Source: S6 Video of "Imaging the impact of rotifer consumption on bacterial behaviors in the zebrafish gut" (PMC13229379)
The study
The authors raise zebrafish larvae germ-free, colonise them with a single gut bacterial strain, feed some of them rotifers (small live prey, UV-treated to lower their own microbial load), and use light sheet fluorescence microscopy in live, anaesthetised larvae to ask whether feeding affects how the bacteria behave.

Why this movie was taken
It shows the midgut region of a live larva (about 6 days old) carrying only Enterobacter ZOR0014 and fed rotifers. The bacteria constitutively express GFP, shown here in greyscale; gut contents, including rotifer material, can also autofluoresce in this channel. Single panel, one fixed optical plane, 100 frames. The printed clock runs from 0.00 to 1.98 and is labelled "h", but the methods give 50 frames per second for such videos, so the values are almost certainly seconds (0.02 s per frame). Scale bar 50 µm.

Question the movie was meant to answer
How are the bacteria arranged in the gut of a fed larva, and what, if anything, do they do over short times?

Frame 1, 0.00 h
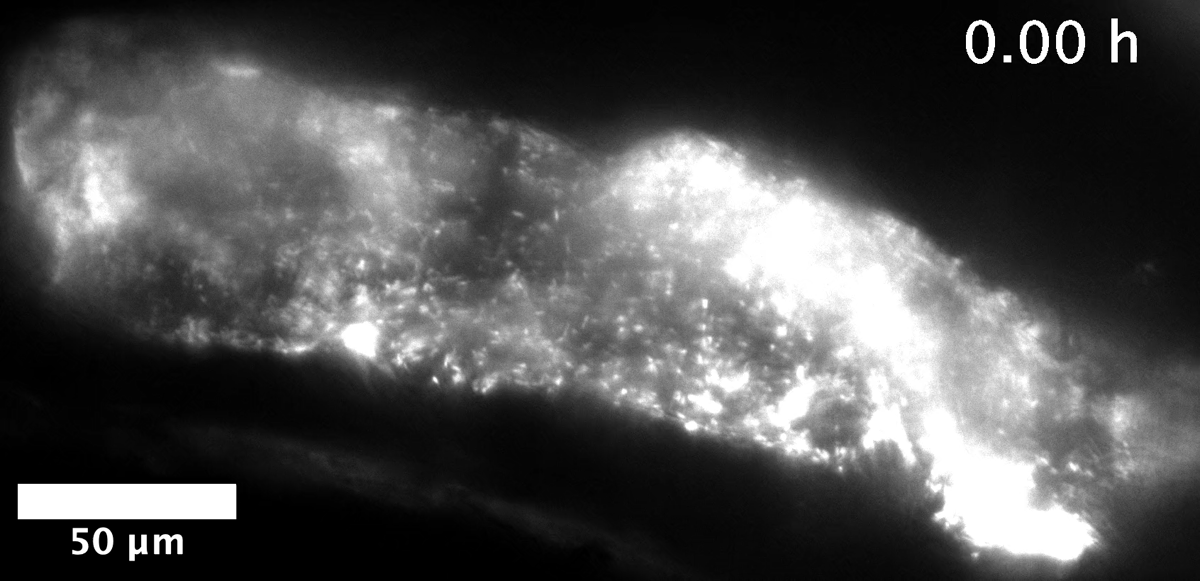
The midgut of this larva is a living tube: a folded epithelium, coated with mucus, encloses a lumen that muscle, under enteric nerve control, normally mixes and pushes along. Its only deliberately introduced resident is Enterobacter ZOR0014, so constitutive GFP marks where these bacteria are, though not how active they are. In earlier work on unfed larvae, zebrafish Enterobacter lived mostly as aggregated, non-motile populations, which leaves them open to being expelled by gut flow (PMC7112236). Rotifers add solid prey, nutrients and digestive activity, any of which might break up clumps, offer surfaces or alter swimming. Two seconds of filming (taking the clock as seconds) can test for swimming and wall movement, but not growth.

At the start, the bacteria hold a mixed arrangement. Many discrete spots, the size expected of single cells or small clusters, crowd one side of the lumen and thin out toward the other. The broad saturated haze and the bright mass at the tapering end are probably not bacteria alone: in the companion z-stack of what appears to be the same gut, both regions also glow strongly in the red rotifer channel. The compact wall-side clump toward the blunt end has little red signal, as a true bacterial aggregate would. The surrounding tissue stays dark, so the population appears confined to the lumen. A single frame cannot show which cells swim.

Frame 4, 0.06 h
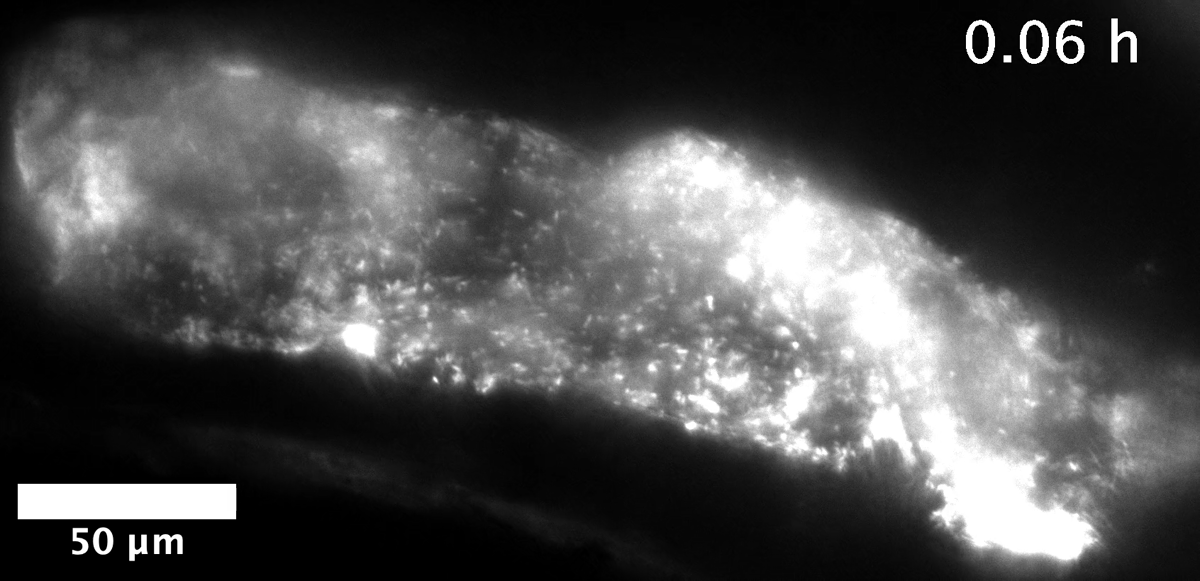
The gut wall and the large bright masses hold still over these 0.06 s, so neither a muscle contraction nor bulk flow is visibly carrying the contents along. Against that steady background, some of the small GFP spots between the aggregates shift slightly or appear and fade, while neighbours only a few micrometres away stay put. Coherent flow would displace neighbours together, so this patchwork hints that some *Enterobacter* are swimming on their own. A bacterium swimming at a typical 20–50 µm/s would cover only about 1–3 µm in this time, and one crossing the thin optical plane would appear or vanish. Brownian jiggling is another possibility, so longer tracks are needed.

The masses and several bright spots keep their places, as rotifer material and packed or trapped cells would. The signal dims by about the same few percent throughout, in tissue as well as lumen, so bleaching or an illumination change is more likely than loss of bacteria.

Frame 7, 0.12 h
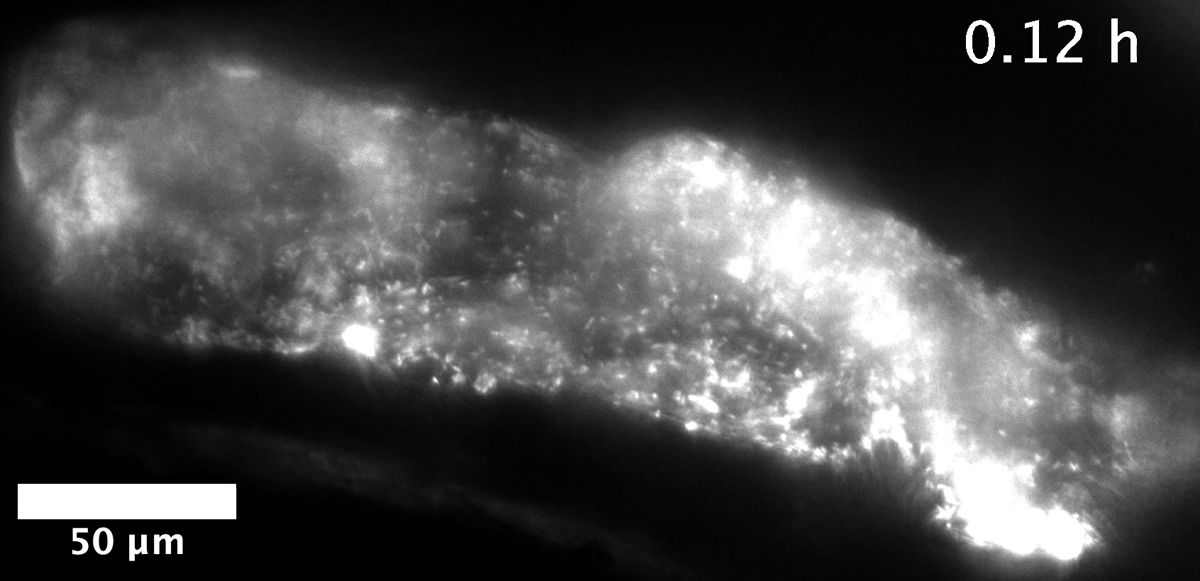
Some *Enterobacter* now look like genuine swimmers, because individual cells can be followed over successive moments. In the spot-rich pocket beside the dense haze, one small GFP spot advances in even steps, roughly 2 µm over 0.06 s (about 35 µm/s if the clock is in seconds), while a similar spot about 6 µm away stays put. A second, brighter elongated spot shifts about 1 µm and fades as it goes, as a cell tilting or leaving the thin optical plane would. Brownian motion would typically move a micrometre-sized cell only a few tenths of a micrometre in this time, so jiggling alone is now a weaker explanation. Other small cells in the lumen advance in the opposite direction at similar speed, some passing within about 15 µm of each other, which a shared current would not produce.

The gut wall and bright masses still do not visibly move, which argues against a contraction. The population therefore probably combines free-swimming cells with held or aggregated ones, though tracks this short cannot say what fraction is motile.

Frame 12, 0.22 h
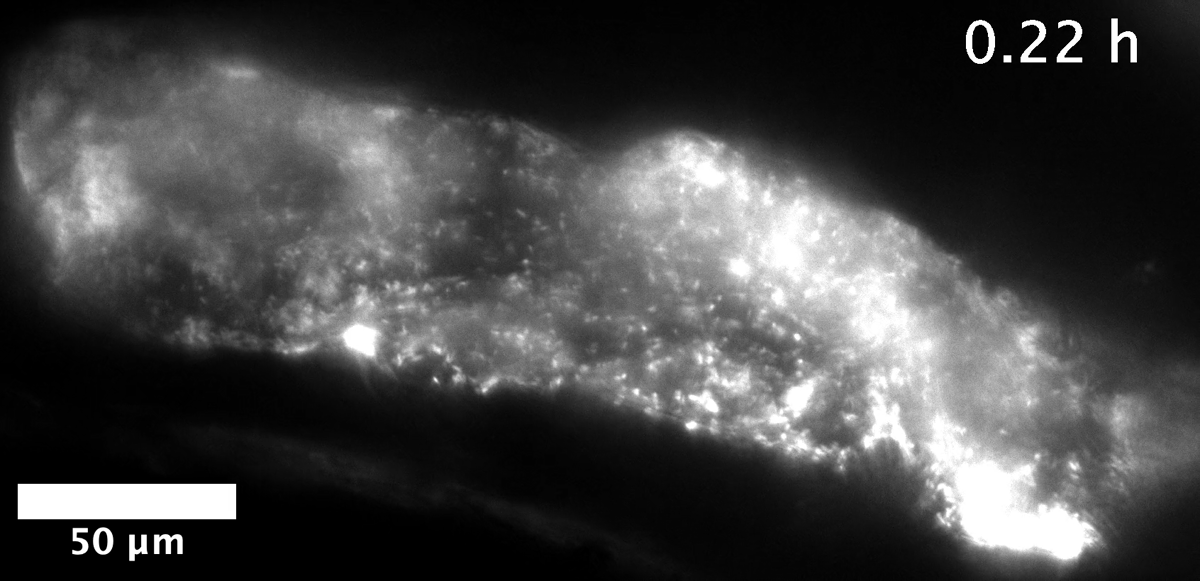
The *Enterobacter* population stays split between held and loose cells, with the changes finest-grained in the darker, spot-rich pocket beside the hazy masses. The earlier swimmer continues the same way and dims as it goes, probably sliding out of the thin optical plane. Beside a dense clump, one bright spot elongates from about 0.18 and then separates in two: one part stays while the other moves roughly 2 µm into the pocket by 0.22, as a loosely held cell swimming off would. It could also be one cell passing close to another. A bright cell higher in the pocket advances more slowly, near 17 µm/s.

The large clumps and many bright spots along the lumen's edge keep their shape and position, probably because cells are bound to one another or caught in mucus or food. Haze, lumen and surrounding tissue have all dimmed by a similar 15–20% since the start, so this is bleaching or weaker illumination, not clumps dispersing.

The wall shows no contraction; only the blunt end has crept, by a few tenths of a micrometre. Larval gut contractions recur about every 30 s (PMC11708011), so this brief calm says little about overall motility.

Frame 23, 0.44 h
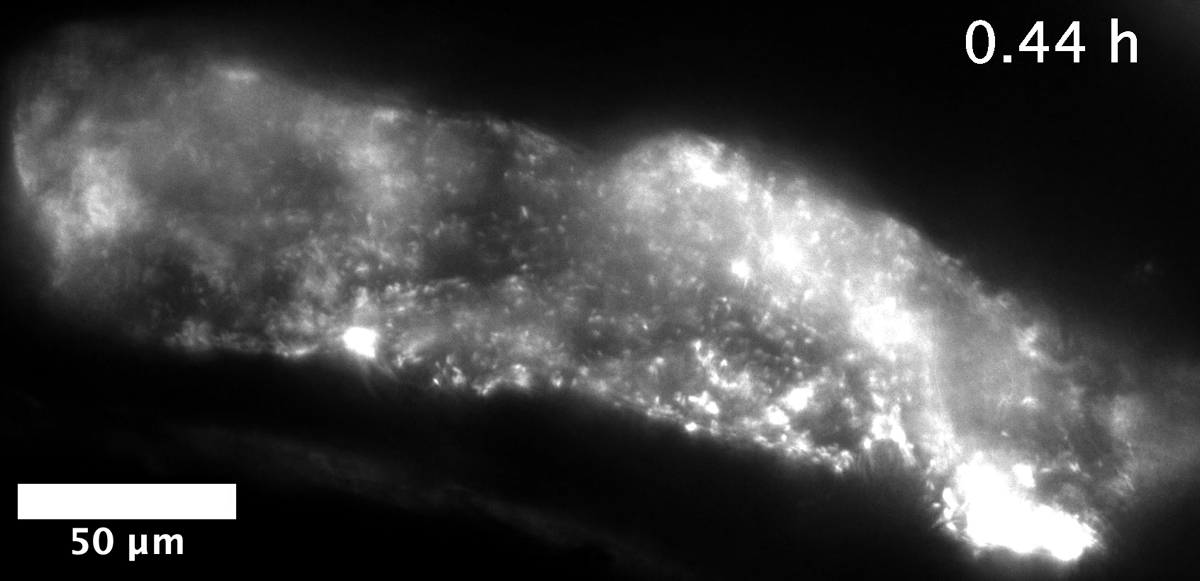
The *Enterobacter* held in clumps are now changing too, though more slowly than the loose cells. Along the edge of a clump bordering the dark pocket, cells brighten step by step into a short, distinct row during the second half of the interval. Bacteria probably tilted or moved into the optical plane, either by wriggling while tethered or because the clump itself flexed. Growth or new GFP synthesis would take far too long.

In the pocket, one bright cell creeps about 2 µm over roughly 0.2 s (near 10 µm/s) and then fades. A neighbour covers nearly 4 µm from about 0.30 to 0.44 (near 27 µm/s), and a fainter cell crosses faster still. Weak fluid drift could explain the creeping cell alone, but not such different speeds within a few micrometres, so swimming accounts better for the group.

The nearby large cluster and wall-side spots stay within about half a micrometre, so no contraction wave is evident. The blunt end of the gut, however, slides about half a micrometre sideways, toward the cluster-lined wall. Overall brightness has levelled off without recovering, which fits a bleaching or illumination transient.

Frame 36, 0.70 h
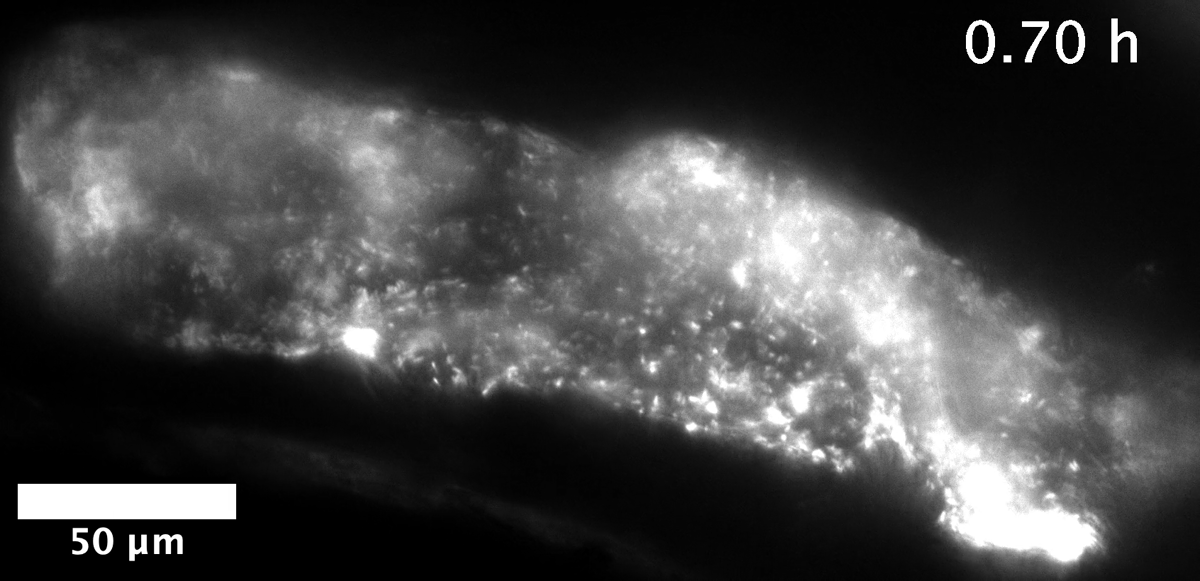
The *Enterobacter* at the clump margins turn over quickly while the clump cores hold. The short row that had lit up beside the dark pocket comes apart by about 0.56: its upper cells fade or leave the plane, and only a compact bright patch remains at its lower end. I earlier took these as slowly changing clump cells. Their loss within about 0.1 s makes loosely held or passing cells more likely, although a brief flexing of the clump edge could do the same.

Within the pocket, many bright cells still appear only briefly, but two can be followed for about a quarter of a second. One runs from the pocket's upper edge toward the clump, covering roughly 9 µm at about 35 µm/s and briefly merging with the slow cell near 0.56; the other crosses at about 30 µm/s in a clearly different direction. Different headings at swimming speed in the same few micrometres argue strongly for swimming over a local current.

The larger clusters, the bacteria-poor hollow between them and the gut wall keep their places, so no contraction or bulk flow is visibly driving this exchange.

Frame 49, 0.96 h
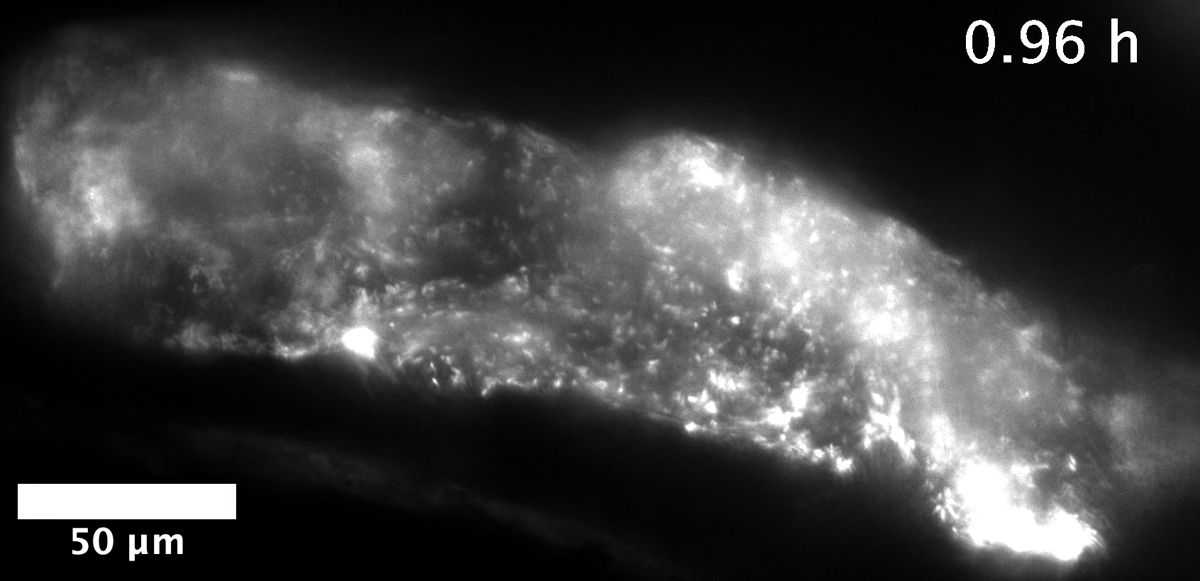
The *Enterobacter* packed against the epithelial fold change together here, which points to the gut contents or wall shifting slightly through the optical plane more than to individual swimming. Between about 0.78 and 0.84, the branched cluster beside the bright mass resolves into distinct, elongated finger-like shapes several micrometres long, and these persist to 0.96. They are probably single rods or short chains held at various angles by neighbours or mucus. Cells along the margin of the bright mass also stand out more clearly, while the edge of the adjacent haze softens.

In the pocket, swimming continues alongside: one small cell travels nearly 6 µm from about 0.76 to 0.96 (near 30 µm/s) past a bright cell that keeps its place. Discrete spots become slightly more numerous than at 0.70, which swimmers entering the plane or the same small shift in depth could each explain.

The wall outline and clusters stay within a few tenths of a micrometre sideways, so no contraction wave is evident. A slight depth movement, from gut tone or sample drift, remains possible.

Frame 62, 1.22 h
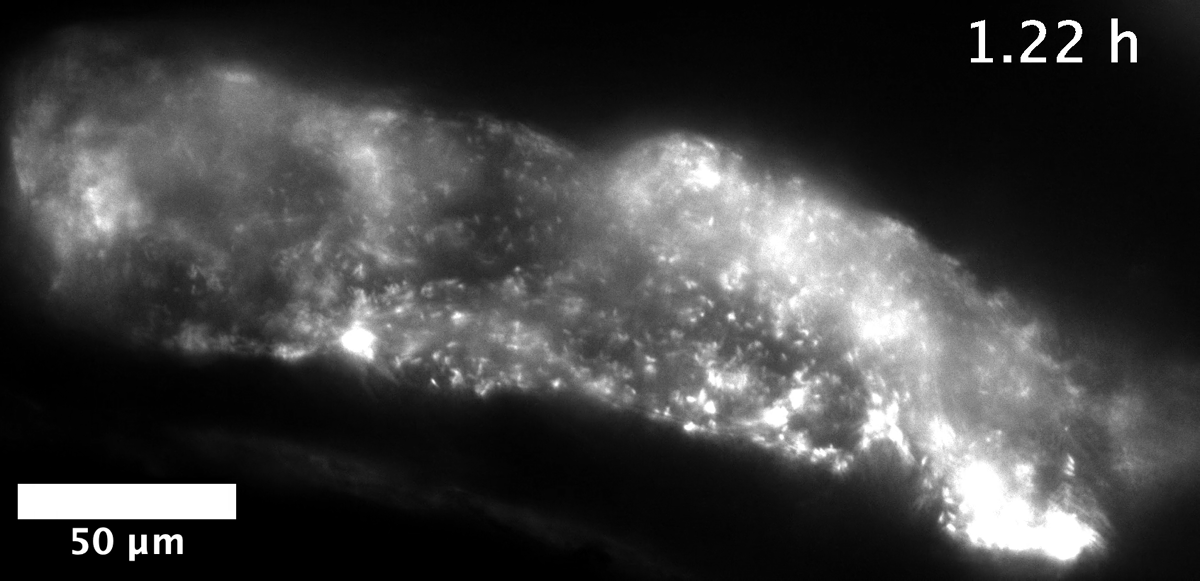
The *Enterobacter* pocket still mixes anchored and mobile cells. One bright cell in its upper part shifts only about 1 µm in all 0.26 s while faint neighbours appear, vanish or change shape between successive moments. Steady flow strong enough to carry those neighbours should also have moved a free cell, so this one is probably tethered to mucus, food or other bacteria. In the haze beyond, a bright cell moves steadily toward the branched cluster at about 30 µm/s, most visibly from about 1.06, so swimming remains the best explanation for much of the turnover.

The clumps remodel more slowly. A bright knot of cells against the wall below the bacteria-poor hollow loosens into separate dim spots by about 1.08, while the finger-like cells of the branched cluster become less distinct. A small flexing of the clumps or shift in depth would explain both.

The gut itself is now creeping: wall and clusters slide together by about 0.4 µm, along its length toward the blunt end. Because widely separated parts move as one, passive drift of the gut or larva is likelier than a contraction wave.

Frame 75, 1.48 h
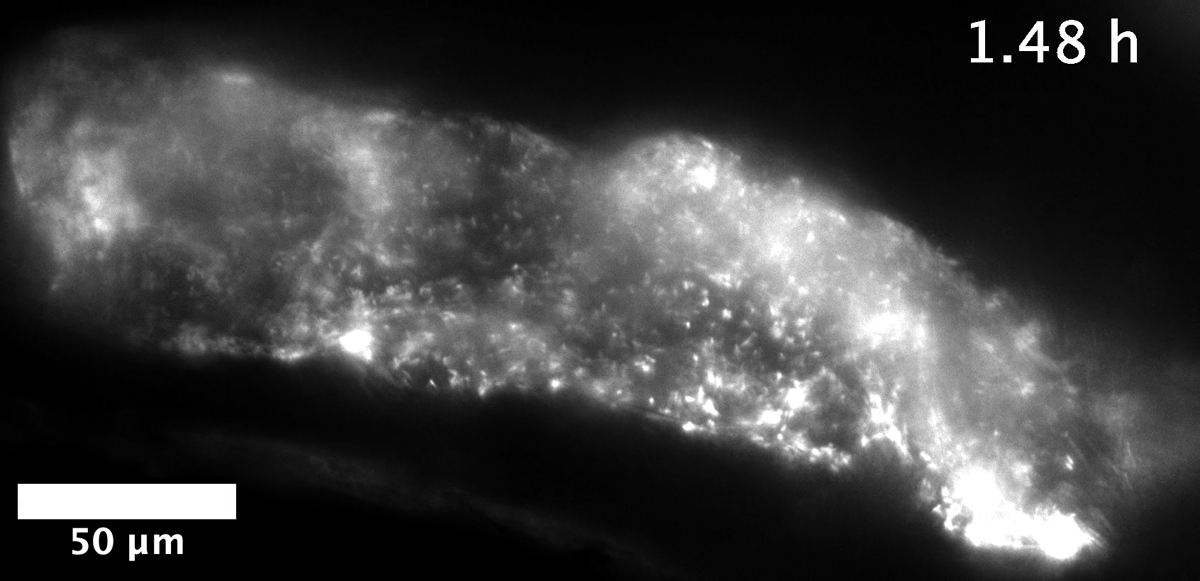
The contents near the bright mass rearrange slowly while many *Enterobacter* remain anchored among them. Haze along the far shoulder of this mass thins, and cells at its opposite margin brighten and regroup by 1.48, yet a pair of elongated cells just beyond the mass keeps its arrangement throughout. The branched cluster also persists, with its finger-like cells most distinct around 1.36 and less so afterward. Cells rocking in place or a slight depth movement of the contents would explain the fingers better than swimming, and their returning sharpness means the earlier blurring was not dispersal of the cluster.

In the neighbouring pocket, small bright cells still come and go within hundredths of a second. One can be followed for about 5 µm in 0.1 s (near 50 µm/s) past cells that hold still, so swimmers are present here too.

Wall, clusters and anchored pair continue to slide together, by about a third of a micrometre toward the blunt end. No local narrowing accompanies this, so it looks like continued drift of the whole gut, not a contraction.

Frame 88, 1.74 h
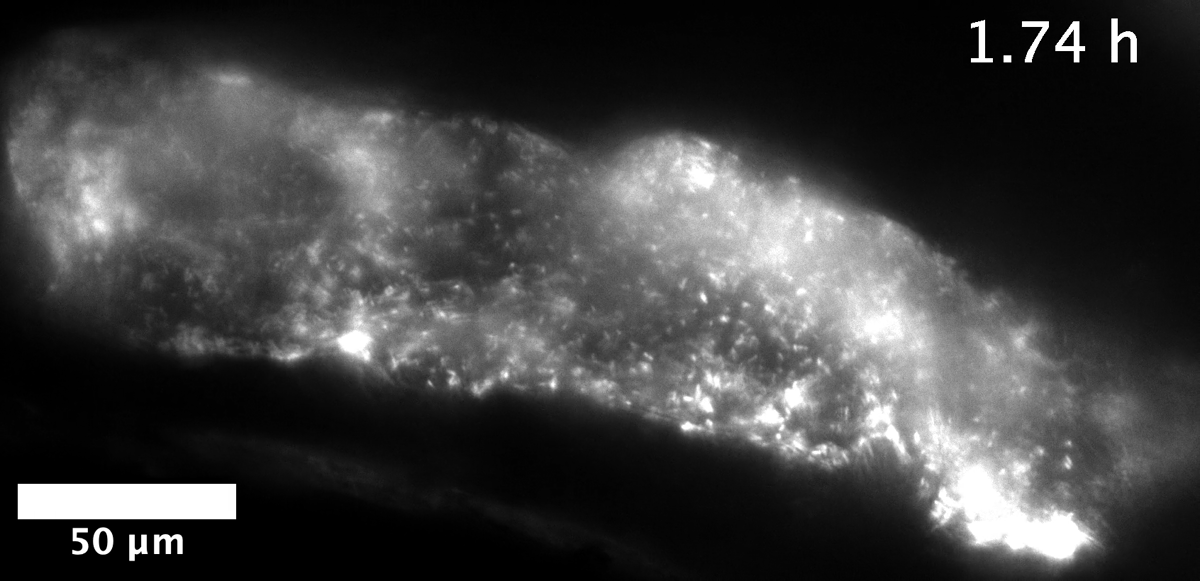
The *Enterobacter* in and around the hollow beside the branched cluster change together late in this interval, most likely because the contents or wall flex or drift slightly through the optical plane. The hollow holds only faint spots at first, then shows several short, nearly parallel streaks by 1.66–1.74. Rods could have swum in or tilted into view, but similar streaks sharpen at the edge of the bright mass and beneath the epithelial fold, while distinct cells along that mass's margin blur. Independent swimmers would not be expected to change in step. Streaks within the dark tissue are more likely scattered light than invading bacteria, so my earlier reading of the finger-like shapes as individual rods is less secure.

In the spot-rich pocket, one small cell runs straight away from the clumps, about 6 µm in 0.12 s (near 50 µm/s), while bright neighbours keep their places, as swimming would produce.

The whole gut slides a further half micrometre toward the blunt end, wall and clusters together. That shared motion makes a small simultaneous depth change plausible, without any propagating contraction.

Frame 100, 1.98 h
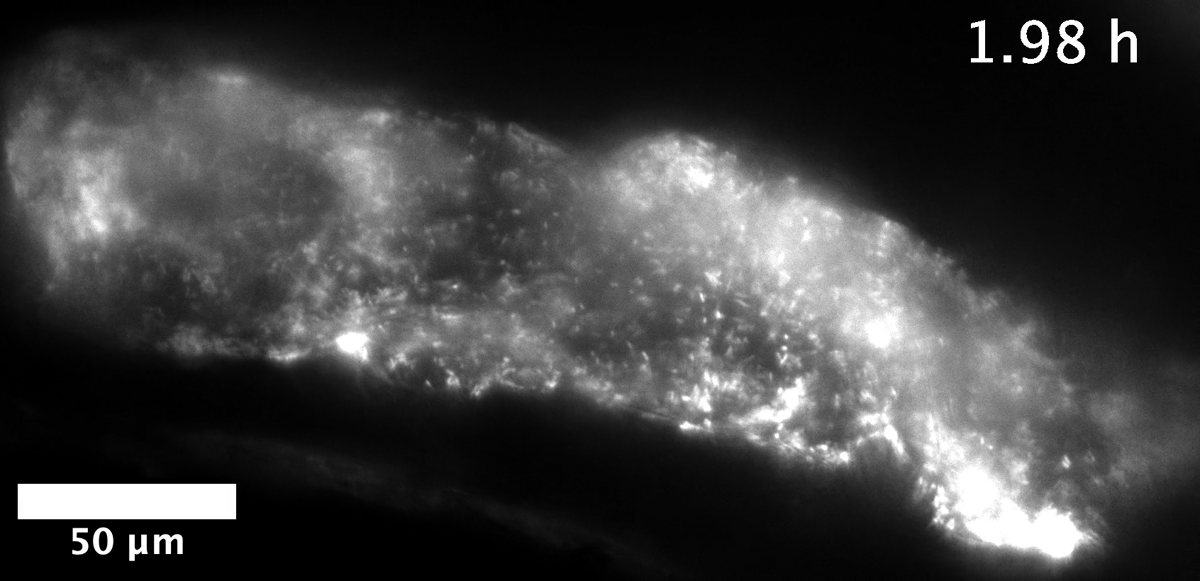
The *Enterobacter* finish as they began, with some cells held and others changing within fractions of a second. In the spot-rich pocket, several bright cells show up in a short row about 5 µm long by 1.86, and by 1.90–1.98 they change into a tighter, irregular group at nearly the same place. Cells rotating or wriggling while loosely tethered would fit, as would swimmers briefly meeting; 0.1 s is too short to call this a new aggregate. Another cell nearby travels about 5 µm at roughly 20 µm/s.

The streaks beneath the epithelial fold and in the neighbouring hollow fade by about 1.86–1.90. This reversal supports a small flexing through the optical plane, or scattered light from above it, rather than bacteria entering tissue.

Wall and clusters slide another 0.4–0.5 µm toward the blunt end, bringing the shared shift since about 1.0 to nearly 2 µm. The gut moved almost as a rigid block, so this is probably passive drift, with no propagating contraction seen. The movie therefore supports a mixed population in this fed gut, clearly including swimmers, but by itself it cannot show that rotifers caused the motility.

